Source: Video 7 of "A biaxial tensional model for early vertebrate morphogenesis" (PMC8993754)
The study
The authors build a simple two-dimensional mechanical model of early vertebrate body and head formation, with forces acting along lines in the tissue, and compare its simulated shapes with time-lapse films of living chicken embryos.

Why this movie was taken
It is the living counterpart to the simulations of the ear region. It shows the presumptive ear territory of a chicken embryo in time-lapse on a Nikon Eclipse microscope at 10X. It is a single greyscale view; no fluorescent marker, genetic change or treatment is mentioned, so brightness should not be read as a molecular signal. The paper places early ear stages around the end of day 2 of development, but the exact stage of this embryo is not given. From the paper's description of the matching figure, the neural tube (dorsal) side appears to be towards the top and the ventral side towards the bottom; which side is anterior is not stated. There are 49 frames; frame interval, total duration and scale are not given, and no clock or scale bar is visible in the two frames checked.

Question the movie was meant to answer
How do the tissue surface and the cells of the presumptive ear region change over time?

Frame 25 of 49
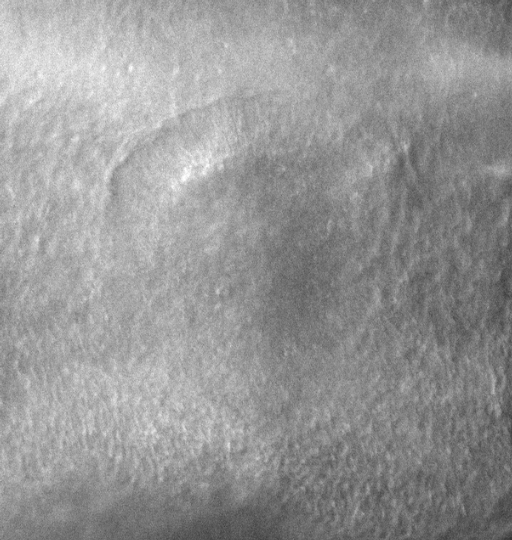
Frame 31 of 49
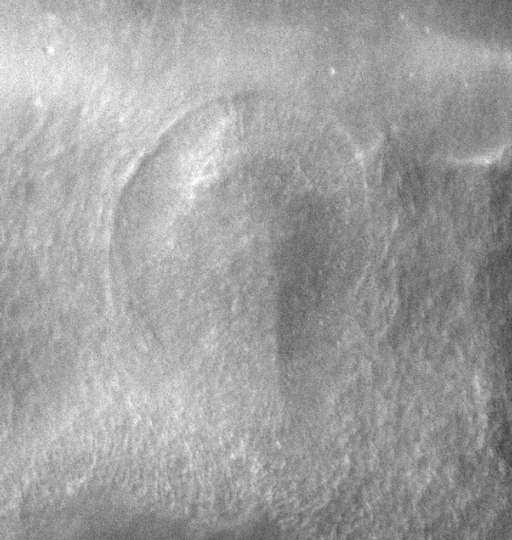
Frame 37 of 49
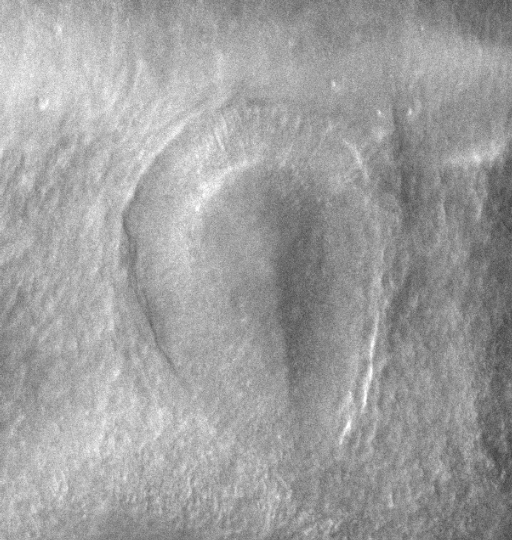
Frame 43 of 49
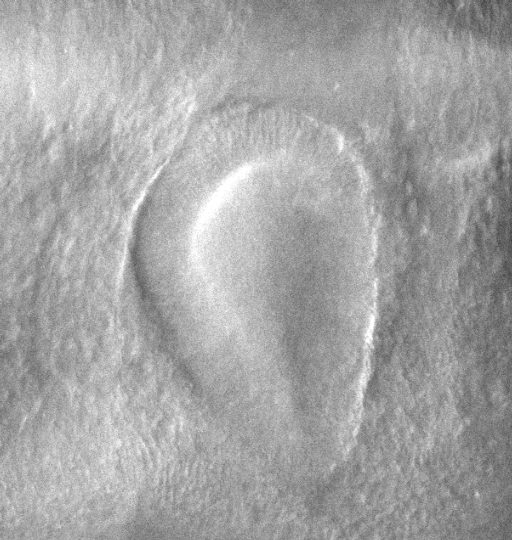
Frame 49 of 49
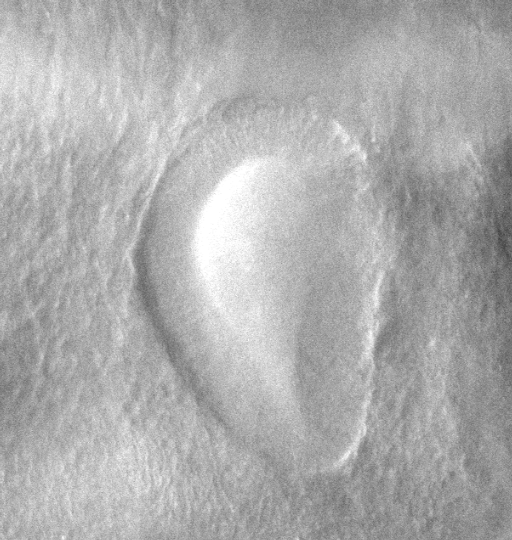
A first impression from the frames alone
The first rim seems to fork: an outer straight ridge is left behind and a new oblique inner crease becomes the real cup margin. Around frames 27 to 33 the first rim continues ventrally as a short, straight, pale dorsoventral ridge. From about frame 31 a separate dark crease appears inside it, angled toward the ventral midline, and by frames 35 to 37 this inner crease is the sharp rim. The pale outer ridge remains outside it as a parallel line, still traceable at about frames 39 to 47 while the inner crease lengthens. The earlier notes treat the rim as one fold that extends; the frames suggest two competing folds, with the inner one taking over. By inference, the ventral taper would then be set by selection of a new hinge inside the first fold line, not by bending the original rim inward. The outer ridge could mark the placode to non-placode boundary and the inner crease the actual bending hinge, or it could be a passive pleat of compressed ectoderm.

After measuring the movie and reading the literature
Ear cup rim splits into two lines ventrally
In one filmed chick ear pit, the left edge shows an outer pale ridge and an inner dark crease that run together in the upper part and separate lower down in 16 of 19 frames, but the film cannot show whether one fold replaces another.

What the film cannot decide comes first. Whether the inner crease is a second hinge that replaces the first needs depth or reliable cell tracking; grain tracking failed and there are no sections. Everything below concerns the left wall of one ear.

The chick ear pit begins as a curved dorsal fold and closes into a pear-shaped cup. On its left wall a pale outer ridge runs straight down while a dark crease bends toward the ventral tip. In frames 31-49 the outer line below the fork is stronger than every background corridor in 17 of 19 frames, the lines are close above and apart below in 18 of 19, and both hold in 16 of 19. The outer line keeps its position through frames 31-39. Before frame 30 it is not above background there, and the right wall shows a second line in only 6 of 19 frames.

The replacement story is not shown. Above the fork the lines stay side by side to the end. The crease mostly advances down from the existing rim, from y=190 at frame 23 to 250 at 32, 290 at 34 and 390 at about 41. Against that, an isolated ventral segment appears in frames 30-31 before it joins. The strip between the lines first widens slightly, then ends 4-24% narrower once drift is removed; it is not swallowed, which fits two hinges as well as one lip.

The simplest reading is one lip seen as two shaded flanks. Contrast order reverses between walls, and the paper used double-slit contrast. The strip's 40-50 px width speaks against it. Compression is possible: outside texture approached faster than the ridge in frames 31-36 (3.4 vs 0.6 px/frame), but correlations were weak, the strip inside moved at 3.8, and the difference was gone by 37-42.

The passages read in the source paper do not describe two lines. Fig. 8F places a late, apparently mirrored ear beside a simulation whose outline forks, but that fork is drawn into the starting mesh. The nearest known result, a companion nose paper, reports a brief 'double nare edge' and calls the ear the top of a tissue hairpin. What is left is the timing and geometry in one ear. Neither other embryo film could test repetition.

Verdict: a real forked contour, one wall, one embryo; cause untested. Optical sections at the stage of frames 30-36 would settle it.

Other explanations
1. Passive pleat of compressed ectoderm, about 20%. For: in frames 31-36 outside texture moves toward the cup at 3.4 px/frame [2.8-4.3], the pale line at 0.6 [-0.1-1.4]. Against: peak correlation outside only 0.28; a line biases its own velocity; in 37-42 the speeds are 1.6 and 1.0 with overlapping intervals; in 25-30 they are 4.1 and 3.5; the strip just inside moves 3.8, like the outside, not slower.
2. Two separate hinges, inner taking over (first reader), about 15%. For: the isolated segment in 31, the wide persistent strip. Against: both lines persist above the fork in 18 of 19 frames by the gap test; onset mostly advances from the existing rim. Persistence of the strip argues against the outer line being absorbed, not against two hinges.
3. Outer ridge marks the territory (crenel) boundary. Not exclusive of the best explanation, 1 or 2; untestable without a marker. For: the simulated outline parts from the crenel boundary at the ear corners. Against: that fork is drawn into the mesh from the start, so it is not independent evidence.
4. Chance streak, focus or drift, about 5%. Against: 17 of 19 frames above all background. For: fails in 34, 43 and in 27-29.
Remaining about 10%: none of these.

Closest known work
Nearest: PMC9674774 (opened, passages), nose morphogenesis: a 'double nare edge shortly visible', attributed to delamination; it calls the nasal pit and the ear the top of a 'hairpin of tissue'. Same: chick sensory pit, double edge, hairpin. Differs: nose, brief; that film was not available to me. Left as new: the count, timing and geometry of a double edge in one ear, lasting at least frames 31-49 and forking ventrally.
PMC9742543 (opened): concave folds flanked by convex ones are usual in bending epithelia; examples are tongue, gut, tooth.
PMC4322616 (opened): chick otic basal expansion then apical constriction; no forked rim in passages read.
PMC12505275 (opened): chick otic closure; no forked rim in passages read.
PMC2946559, PMC4736041: abstracts only.

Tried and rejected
Single-point tracking: median correlations from about 0.5 to 0.9, slides along lines, neighbours jump; cannot say if the strip rolls in. Small-window velocimetry recovered an imposed 3,2 px shift but scattered on real frames. Pooled strips only indicative. Per-row minima jumped between streaks; replaced by path tracing. The line filter of a check was partly scoring the rim lip from frame 40 (best at y=270), so I re-tested strictly below the fork. Narrowing at fixed rows first suggested absorption of the ridge; drift correction left 4-24%, so dropped. 'Zippering' of the fork is about half drift. A matching fork on the right wall: 6 of 19 frames, not kept.

